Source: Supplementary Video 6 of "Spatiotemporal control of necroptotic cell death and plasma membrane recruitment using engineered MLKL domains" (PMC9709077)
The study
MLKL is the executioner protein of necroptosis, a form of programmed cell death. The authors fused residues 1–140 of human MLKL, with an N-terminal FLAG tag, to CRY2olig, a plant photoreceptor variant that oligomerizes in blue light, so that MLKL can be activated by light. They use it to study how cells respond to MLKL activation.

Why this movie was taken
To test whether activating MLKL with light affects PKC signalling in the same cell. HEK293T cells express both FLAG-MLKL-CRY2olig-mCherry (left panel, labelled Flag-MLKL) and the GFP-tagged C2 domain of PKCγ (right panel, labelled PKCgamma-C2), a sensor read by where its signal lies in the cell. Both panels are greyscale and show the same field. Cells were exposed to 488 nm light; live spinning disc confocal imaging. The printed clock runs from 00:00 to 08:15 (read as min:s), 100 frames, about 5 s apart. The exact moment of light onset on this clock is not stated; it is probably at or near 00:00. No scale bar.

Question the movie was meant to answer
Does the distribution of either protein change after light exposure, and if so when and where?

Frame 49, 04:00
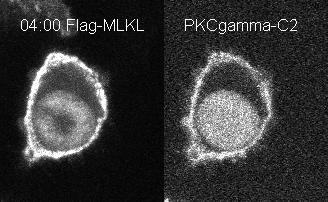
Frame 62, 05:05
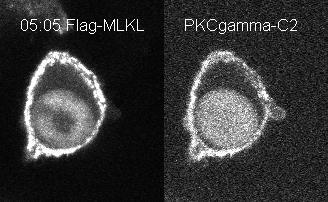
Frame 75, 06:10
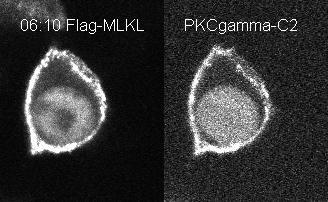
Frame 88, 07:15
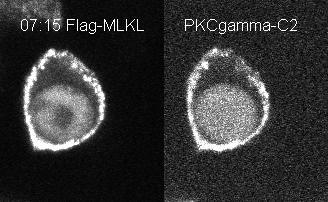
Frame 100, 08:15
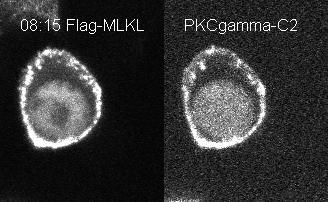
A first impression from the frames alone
Where the surface lifts outward, MLKL tends to stay in the inner layer while C2 marks the outer edge. Seen: the bleb is clearly outlined by C2 but holds only faint MLKL. The two-layered flank keeps its brightest MLKL in the inner beaded band. At 08:15 C2 outlines a broad outer edge on the shoulder while MLKL beads remain further in. Known: a bleb forms when membrane separates from the actin cortex. Inference: MLKL oligomers may be held by the cortex, or be too large and slow to flow into newly lifted membrane, so the surface sorts into MLKL-rich old patches and MLKL-poor new ones. MLKL might then be a structural mark left by detachment, and new blebs might be less leaky. C2 also labels the inner band on the two-layered flank and a knot at the shoulder, so folded membrane is a serious alternative, and the channels differ in contrast.

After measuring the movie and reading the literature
Fresh blebs carry little of the death protein
In one cell attacked by light-activated MLKL, two blebs and one late bulge were coated by a calcium-dependent membrane sensor (PKCγ-C2) but held only about a fifth to a third of the MLKL expected from that sensor; the cause is untested.

When MLKL attacks a cell, its surface lifts into blebs. Does MLKL ride out on the lifted membrane? The controls that would settle why it might not (a neutral membrane marker, actin, lipids, mobility) are absent, so the cause is untested. What can be seen is a distribution, in one cell.

At two blebs and one late bulge, MLKL is scarce. After removing background and rim glow, the right-hand bleb has 6-10% of the neighbouring rim's MLKL but 36-47% of its C2, a ratio of 0.17-0.24. The left bleb, not listed by the first reader, gives 0.26-0.31; the shoulder 0.18-0.20, or about 0.30 by line profile. Over all six lifted sites measured, four are at 0.34 or below, one is intermediate (0.47-0.67) and one, the reader's two-layered flank, shows no sorting (about 1-1.3). A cruder mask gives a weaker deficit at the right bleb, about 0.4. Registration and saturation do not explain the blebs.

At the two blebs the deficit lasts 50-70 s. Rim MLKL apparently does not flow in. Nor is fresh MLKL recruited, though at light onset it reaches the membrane with a half-time of 2.6 s. So, by inference, either the recruitable pool is spent or the bleb lacks the lipids MLKL needs. Cortex anchoring alone does not suffice, and spikes that look MLKL-poor fit it badly. C2 is a calcium sensor and could overstate the contrast: at the shoulder it does not exceed cytosol, though at the two blebs it is about twice cytosol while MLKL is below it.

Evidence elsewhere is divided. Supplementary Fig. S5 shows GCaMP-filled blebs with faint MLKL in the two conditions I enlarged, by eye. Against it, the one bleb in Video 3 has MLKL along one edge, and lobes from retracting processes in Video 4 are MLKL-rich. Whether membrane was labelled before it was reshaped may decide, but that is untested.

The authors use this experiment for C2 timing, and Fig. 3C stops at 150 s, before blebbing. The nearest known result is exclusion of caveolin-1 and Piezo1 from blebs; phosphorylated MLKL, by contrast, has been found in shed necroptotic bodies. What remains new is narrow: light-clustered MLKL largely missing from two blebs and a bulge of one cell. That such blebs leak less is untested.

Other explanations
1. Lipid difference, about 18%: MLKL needs phosphoinositides, C2 needs Ca2+ and phosphatidylserine (established knowledge). FOR: would explain why residual MLKL is not recruited. AGAINST: no lipid probe; rim MLKL persists.

2. C2 over-representation (local Ca2+, luminal C2) rather than MLKL deficit, about 14% as sole cause. FOR: C2 is not a neutral marker; the bleb interior is not empty; at the shoulder C2 outside the rim (59-66) is no higher than cytosol at frame 99 (about 76). AGAINST: at the two blebs MLKL (19-33) is below apparent cytosol (53-55) while C2 (54-71) is about twice cytosol (25-30). Cytosol values include rim blur and a thin bleb dilutes signal, so only the contrast between channels counts. GCaMP in S5 is also Ca2+-dependent.

3. Curvature sorting as for caveolin-1 and Piezo1, about 13%. FOR: precedent, and those proteins are also excluded from filopodia, as MLKL looks faint in spikes. AGAINST: no known inward-curvature preference of MLKL; convex lobes in Video 4 carry it.

4. Fold, focus or display artefact, about 5% for the blebs; the likely reading for the flank. Registration, saturation and linearity checks point the other way for the blebs.

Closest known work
NEAREST, opened in keyword passages: PMC13213987. Cav1 and Piezo1 are excluded from the expanding bleb surface and held at its base; PODXL and PD-L1 spread over it. Same: a membrane protein missing from fresh blebs beside one that enters. Left as new: that the protein is light-clustered MLKL during an attack on the membrane, in one cell. Not new: that blebs sort membrane proteins.

PMC7305196 (opened in passages): MLKL hotspots; annexin-positive protrusions need not coincide with annexin hotspots. No MLKL/membrane ratio on blebs in the passages read.

PMC5501695 (opened in passages) and commentary PMC6551822: pMLKL is found in shed necroptotic bodies, the opposite direction, in bulk.

PMC11967802 (opened in passages): optoMLKL hotspots, shedding and blebbing; no sorting described in the passages read.

PMC3931818 (abstract only): toxin-damaged membrane is isolated and shed.

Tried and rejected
Panel misregistration, clipping and saturation and display non-linearity rejected as causes for the blebs. Two-layered flank rejected as a sorting site. The mask without halo subtraction merged rim glow with bleb and was replaced by; it gives a weaker deficit. Video 3 rejected as a clean repeat. Video 8 cannot test it: C2 and MLKL are in different cells. Seven searches found no report of MLKL-poor blebs; they cover titles and abstracts only, so absence is weak.

